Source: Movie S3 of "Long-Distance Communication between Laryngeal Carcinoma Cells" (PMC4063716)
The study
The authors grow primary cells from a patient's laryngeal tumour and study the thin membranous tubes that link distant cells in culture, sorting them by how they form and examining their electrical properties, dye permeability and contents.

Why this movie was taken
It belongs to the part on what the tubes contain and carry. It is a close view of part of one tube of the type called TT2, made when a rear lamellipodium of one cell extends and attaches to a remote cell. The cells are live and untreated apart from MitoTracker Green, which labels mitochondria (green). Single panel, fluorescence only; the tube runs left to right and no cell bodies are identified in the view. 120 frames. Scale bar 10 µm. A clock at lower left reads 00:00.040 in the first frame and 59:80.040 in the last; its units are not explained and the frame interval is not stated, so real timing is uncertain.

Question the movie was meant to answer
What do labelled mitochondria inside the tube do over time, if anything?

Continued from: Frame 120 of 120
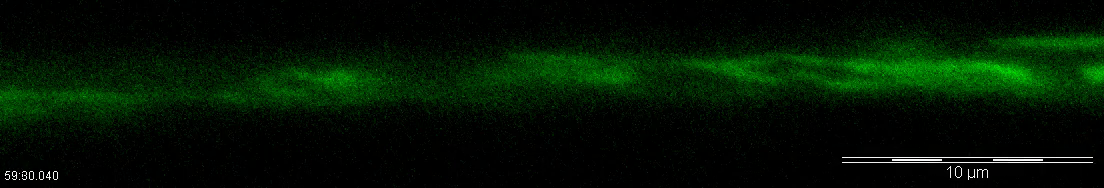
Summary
This TT2 tube works as a shared corridor in which mitochondria run, pause and reverse largely independently. Times assume 30 s per frame, as the clock suggests. In the first 3 min one isolated mitochondrion moved away from the long threads, then turned back. By about 14 min two mitochondria travelled in opposite directions at once. From about 24 to 34 min, mitochondria ran toward the isolated one, the fastest tip reaching roughly 0.16 µm/s. One strand reached it, pulled back and returned. By 41 min the resulting line was leaving the middle of the tube at up to 0.13 µm/s, with a fainter strand following along the opposite edge. A strand then broke apart near 42 min, and neighbouring mitochondria regrouped, separated and rejoined in the image until 59 min. Opposing motors, with tethering, probably produce this traffic, but no motor or track is labelled. In B-lymphoma nanotubes, mitochondria also move both ways with frequent stops, averaging about 0.03 µm/s, and blocking kinesin or the actin motor myosin VI slows them [PMC11011538]; so actin motors may share the work here too. Neighbours holding still during runs argue against bulk flow. Slow creep of middle mitochondria late on, however, means some drift of the tube or its contents cannot be excluded.

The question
The movie answers this partly. Clearly, labelled mitochondria inside the tube move: they travel in both directions, stop, reverse, bend and pass alongside one another. The reversal between frames 3 and 7, opposite movements around frame 29, the 12 µm advance by frame 64 and the fast departure in frames 78–83 show this best. Speeds of about 0.02–0.16 µm/s depend on my reading of the clock, and 30 s sampling hides faster runs. The movie does not show a mitochondrion entering or leaving a cell, because no cell body is in view, so transfer is not demonstrated. Fusion and fission also remain unproven, because strands overlap and drift through focus, and brightness does not measure activity.

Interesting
1. The two ends of one mitochondrion can stall or reverse at different times, and its body shortens and kinks (frames 3–7 and 29–35); in another, the tip ran on while the rear stopped (frames 48–51). This could mean that motors or tethers at separate points compress or stretch it. Moderately sure; tilting out of focus and overlapping partners could contribute. Fast 3D imaging with labelled microtubules and actin, then inhibition of kinesin, dynein or myosin, would test it.

2. Mitochondria pass side by side and later crowd into a multistranded bundle at one end (frames 55–64 and 88–99). The TT2 may offer several tracks, and mitochondria may collect where tracks end or traffic stalls. Sure of the overlap, less sure of accumulation. Electron tomography, and longer imaging with both cells in view, would test it.

3. A thinning strand breaks and its parts stay separate (frames 83–94). This could be fission inside the tube or end-to-end mitochondria parting. Low confidence in fission. Labelled Drp1, Drp1 inhibition and matrix photoactivation, which shows whether the strand was continuous beforehand, would separate these.

